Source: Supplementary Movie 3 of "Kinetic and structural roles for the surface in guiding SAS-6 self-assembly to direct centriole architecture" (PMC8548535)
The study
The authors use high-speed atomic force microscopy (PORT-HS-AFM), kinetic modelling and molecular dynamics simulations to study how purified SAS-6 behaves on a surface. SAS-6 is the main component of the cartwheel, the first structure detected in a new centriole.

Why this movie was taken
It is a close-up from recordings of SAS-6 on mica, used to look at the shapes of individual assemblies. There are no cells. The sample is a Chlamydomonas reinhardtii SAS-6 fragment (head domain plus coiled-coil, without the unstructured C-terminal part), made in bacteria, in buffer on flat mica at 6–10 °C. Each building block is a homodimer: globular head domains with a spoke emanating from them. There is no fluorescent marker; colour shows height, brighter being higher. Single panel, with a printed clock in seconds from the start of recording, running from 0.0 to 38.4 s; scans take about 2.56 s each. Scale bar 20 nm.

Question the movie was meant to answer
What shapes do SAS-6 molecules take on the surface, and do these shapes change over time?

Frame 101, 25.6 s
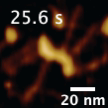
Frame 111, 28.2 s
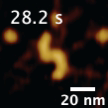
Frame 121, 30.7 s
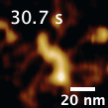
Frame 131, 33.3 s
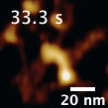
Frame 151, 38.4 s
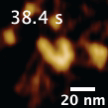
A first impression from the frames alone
A misjoined S may be corrected to a one-way arc when its lower half flips over. At 35.8 s the lower arc runs away from the junction and turns down. At 38.4 s the upper limb is near its old place, but the rest now turns up, so all the curvature has one sign. Reflecting the lower arc across the chain's local axis gives roughly the new limb, which is what a half-turn of that arc about the chain axis would produce. Bending in the plane cannot do this without reversing an arc's curvature. The end that would have to leave mica had been the tallest point for the three preceding scans, which fits a lifted end before a flip. If so, a flipped chain could be rescued by twisting at one weak contact rather than by full disassembly. Only one before-and-after pair exists. Head area falls by about an eighth, and a large body enters beside the hook, so loss of the lower arc and docking of another piece at nearly the same place is a strong rival.

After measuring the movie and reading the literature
An S-shaped protein chain becomes a hook
In one SAS-6 chain, seen once, an S-shape was replaced by a one-way hook between two scans; the change is real, but no scan shows how it happened, and exchange or folding of overlapping pieces explains it at least as well as a corrective flip.

The tests this claim most needs cannot be run on these files: no scan falls between the S and the hook, and free protein was never removed. The tests that could be run did not single out a flip.

SAS-6 chains curve because each homodimer meets the next at about 40 degrees. In an S the two halves curve oppositely; making one smooth arc needs one half turned over or replaced. The first reader proposed a turn-over.

What is seen is one transition in one molecule. The hook is real: its centreline turns about -188 degrees with none the other way at three of three thresholds. The same measure was one-signed the other way at 33.3 s, so it is not unique to the hook. The tall end is real, and its loss at the hook exceeds the change in 20 of 21 matched objects, which fits a flip but equally loss of a stacked piece.

The tall end did not merely lift. When it appeared the chain brightened 1.80-fold; none of 18 matched objects did, though the field rose 16% and the gain was not confined to the tip. Added protein is the simpler inference. Geometry is undecided: hinged at the S-junction reflection beats rotation, but at the better hinge lower down they tie. Twelve of twelve unrelated arcs complete the hook better than the chain's own whole lower arc; that comparison handicaps the own arc, which was cut long. Spokes are not above the image median on the hook's lower right.

Movie 3 is a crop of Movie 1, which runs on. The notch is still visible at 220.2 s, the body is then compact, and at 233.0 s it is bent one way; the S does not return in six scans. This counts against a merely momentary distortion. At 235.5 s the upper limb is separate or gone, so no lasting corrected arc is shown. One scan after the hook the neighbour shrinks from 126 to 42 px while the chain gains about 45, and the chain's 1.19-fold brightening is matched by only 2 of 24 objects: suggestive of exchange, not proof. The fall at the hook itself is ordinary (6 of 21 controls fell more).

No clear repeat was found: of 36 S-like tracks in Movie 1, eight were viewed and one is ambiguous. The paper calls S-shapes transient and shows stills; its dissociation rate makes contact opening common. Twist-kinks with half-turns are known in theory.

Verdict: an S-to-hook change of unknown mechanism, most likely exchange or overlap (about 60%); a whole-arc flip about 12%.

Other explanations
(a) Half-turn flip of the whole lower arc at the S-junction, about 12%. For: one-sign curvature; reflection beats rotation at junction hinges (0.71-0.75 versus 0.57-0.66); loss of the tall spot beyond 20 of 21 controls; no return to S in 6 scans. Against: with free placement, reflection (0.799) is no better than rotation (0.823) and worse than 12 of 12 unrelated arcs; tall tip came with added signal; spoke signal on the hook's lower-right side equals the image median (47 and 47), though spokes are often invisible.
(b) In-plane fold of the end piece about a point in the lower arc, about 15%. For: r=0.924. Against: a fold of about 165 deg is implausible for an intact contact.
(c) Twist-kink expelled along the chain, about 8%. For: theory; later shapes stay one-way. Against: no travelling inflection is seen.
(d) Scan distortion or tip drag, about 5%. For: 2.6 s scans; chain brightness varies 0.79-1.21-fold between scans. Against: neighbouring dimers keep their places.

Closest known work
Nearest: PMC8548535 (source, opened in part): same molecule, S called transient, formation by merging, coagulation-fragmentation kinetics. PMC7023455 (opened, passages): theory of helical filaments on a plane; an inflection is a twist-kink holding a localised twist of pi, slightly lifted; no SAS-6 and no observed S-to-arc event. PMC8217511 (opened, passages): same AFM assay with monobodies; no S-to-arc event in those passages. PMC9023468 and PMC7914567: search hits, not opened. Left as new: one observed S-to-hook change, mechanism unknown.

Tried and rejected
Rotation versus reflection as a decisive test: ties at the best hinge and with free placement. Brightness fall as proof of loss: rejected, 6 of 21 controls fell more. Tall end as a global imaging change: field brightened 16%, but 0 of 18 controls reached 1.80-fold. Automatic S count as replication: rejected on viewing 8 of 36 tracks; the detector does find the known S (frames 197, 199, 204). My first wording that the hook 'collapses by the next scan' and that correction is 'contradicted' was too strong: the notch is still there at 220.2 s and the S does not return. Could not be run: faster scans, washout of free protein, a torque simulation.

